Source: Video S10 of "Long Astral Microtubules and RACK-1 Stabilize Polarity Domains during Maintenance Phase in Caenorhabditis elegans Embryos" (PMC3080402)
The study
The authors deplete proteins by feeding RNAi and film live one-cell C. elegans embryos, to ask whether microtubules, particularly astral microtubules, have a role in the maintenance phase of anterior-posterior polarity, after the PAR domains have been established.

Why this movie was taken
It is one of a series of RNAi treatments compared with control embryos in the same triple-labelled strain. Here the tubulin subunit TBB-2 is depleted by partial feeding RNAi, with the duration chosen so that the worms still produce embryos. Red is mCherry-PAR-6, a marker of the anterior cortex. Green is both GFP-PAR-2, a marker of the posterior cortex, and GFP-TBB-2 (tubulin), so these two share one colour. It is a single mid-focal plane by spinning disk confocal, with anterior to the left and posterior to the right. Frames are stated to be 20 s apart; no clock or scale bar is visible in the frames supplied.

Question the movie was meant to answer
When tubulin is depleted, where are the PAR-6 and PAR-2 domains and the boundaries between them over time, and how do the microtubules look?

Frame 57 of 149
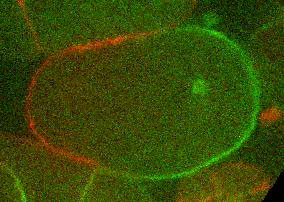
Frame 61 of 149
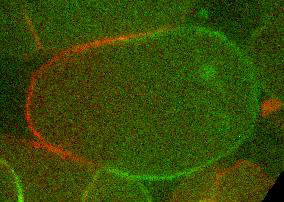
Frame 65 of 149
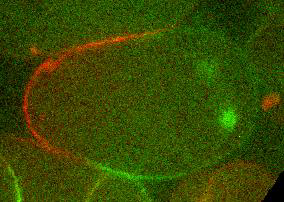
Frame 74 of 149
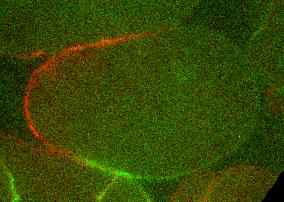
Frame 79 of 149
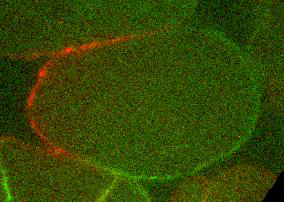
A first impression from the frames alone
PAR-2 is lost from the cortex nearest the late-mitotic tubulin bodies and kept on the far flank. Seen: from frame 60 to 68 two compact tubulin bodies lie near one posterior flank and near the posterior pole. PAR-2 falls on exactly those stretches of cortex but stays bright on the opposite flank. At frame 77 a tubulin body flares beside that retained flank, where PAR-2 is dimmer, and the pole starts to regain a cap by frame 79. At frame 148 PAR-2 is again dim at the pole near a tubulin body. Known: centrosomal Aurora A can locally suppress cortical contractility, and control PAR-2 in this series also dims at the pole in anaphase. Inference: short-range diffusible activity from mitotic centrosomes, not long asters, may strip PAR-2 or its cortical support. Off-centre stunted poles would then make a normal polar loss lopsided. The earlier notes treated it as lateralization without linking it to centrosome distance. Focus and tilt may contribute, because the bodies also come and go.

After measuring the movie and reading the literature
Polarity protein leaves cortex near off-centre spindle poles
In two worm embryos with small, off-centre spindles, the polarity protein PAR-2 left the cortex nearest the spindle poles late in mitosis and appeared on the far flank, probably a lopsided form of a known cortical response to centrosomes, though the cause was not tested.

The C. elegans zygote normally keeps PAR-2 on its posterior cortex through mitosis. In this tubulin-depleted embryo two small tubulin bodies lie across the posterior half, and the first reader saw PAR-2 vanish near them and stay on the far flank.

What could not be tested comes first: there is no z-stack, centrosome marker, myosin marker or Aurora A inhibition, and each condition is one embryo. The cause is inferred.

The loss is seen. PAR-2 at the posterior pole falls from 42 to 0 between frames 55 and 66 and recovers over the next 30 frames; the near flank falls from 35 to under 4. Exposure is steady and no frames repeat. The far flank does not just keep PAR-2: cortex with almost none gains it (4 to 57), and the lower edge moves from about 80 to 140 degrees. A neighbour's PAR-2 inflates part of this, but not the stretch beyond its junction. Loss is equal on both sides out to 45 degrees; sidedness begins at 75. The frame 77 claim does not hold.

Lopsided loss appears in 2 of 2 embryos with an off-axis posterior spindle and measurable PAR-2: this one and uncrowded zyg-9(RNAi), where near the asters 55 falls to 1 and far away 2.5 rises to 48. A third, dnc-2, is too faint. Pole dimming occurs in 4 of 5 other movies. Flanks brighten in zen-4, then fade in the measured sectors; rack-1 dims with no flank gain.

Several results weaken a pure distance rule. In zyg-9, angle from the pole predicts loss better than distance, both flanks gain at first, and by frames 76-80 loss reaches 24 um. Haze makes readings closest to the bodies unreliable. In-plane PAR-2 falls 66-84%, so flow in this plane is not the whole story.

The paper displays the event in Fig 4L and 4O without describing it in the text read, and measures domain shifts only at nuclear envelope breakdown. The nearest opened paper, Longhini and Glotzer, shows ECT-2 leaving cortex near centrosomes in anaphase, also with tubulin depleted and in zyg-9, involving Aurora A and myosin flow; a later model fits this from centrosome position. The simplest reading is that PAR-2 follows that known response, made lopsided by an off-axis spindle. What is left as new is the PAR-2 relocation itself, in two embryos. Direct kinase stripping and pole-centred loss remain open.

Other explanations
(1) Direct stripping of PAR-2 by centrosomal kinase (first reader), about 20%. For: 66-84% in-plane loss; half-loss almost simultaneous (f61-63) from -60 to +45 deg; rack-1 dims without flank gain. Against: gain on far cortex in tbb-2, zyg-9 and zen-4 implies redistribution.
(2) Pole-centred or global late-mitotic loss of PAR-2, independent of centrosome distance, with lopsidedness from cell shape, contact or a shifted domain, about 13%. For: |angle| beats distance in zyg-9; tbb-2 is symmetric to 45 deg. Against: sidedness at 75-90 deg in tbb-2 and at 90-130 deg in uncrowded zyg-9.
(3) Focus, tilt or neighbour fluorescence as the whole effect, about 5%. For: bodies blink in and out; neighbour adds to 95-115 deg. Against: smooth recovery and the zyg-9 repeat.
(4) Long astral microtubules as carriers, about 2%. Against: stunted asters (paper: 1.5 um at NEBD); their length at the time of loss was not measured here.

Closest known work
Nearest, opened in part: PMC9799973 (Longhini & Glotzer 2022). ECT-2 leaves cortex approached by a spindle pole after about 10 s; with tubulin depletion plus nocodazole the loss is broad and centred on the centrosome; hyper-asymmetric in zyg-9; reduced by AIR-1 depletion; amplified by myosin flow. Same: anaphase timing, reduced microtubules, zyg-9. Differs: protein is ECT-2/myosin; no PAR-2 redistribution in the passages read.
PMC12188313, opened in part: model of AIR-1 diffusing from centrosomes, with flow needed to fit ECT-2, including zyg-9; PAR-2 profile not given in passages read.
PMC6417861 and PMC8490981: abstracts only (AIR-1 in PAR-2 establishment; Aurora B polar clearing).
PMC7115938 (Kapoor & Kotak): not available.
PMC3080402: source, opened.
Left as new: PAR-2 itself being lost near, and gained far from, an off-axis spindle, in 2 embryos. The paper behind ref. 45 was not read and may cover part of this.

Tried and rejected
- Neighbour fluorescence as whole cause: rejected.
- Bleaching, duplicated frames, saturation: rejected.
- In-plane transport with constant total: rejected in tbb-2; out-of-plane movement unseen, total not computed for other movies.
- f77 body dimming the far flank: not supported.
- dnc-2 as displaced long-aster control: too faint.
- Rigid rotation of both domains: PAR-6 upper edge stays near -70 deg.
- My earlier statement that zen-4 flanks "rise and stay" was too strong: they fade in the measured sectors, although bands persist in the kymograph.
- Checks ended in script errors, rerun as 21 and 31 (sector values printed by 16 before its error are used).
- Searches 34-36 found no matching PAR-2 paper.

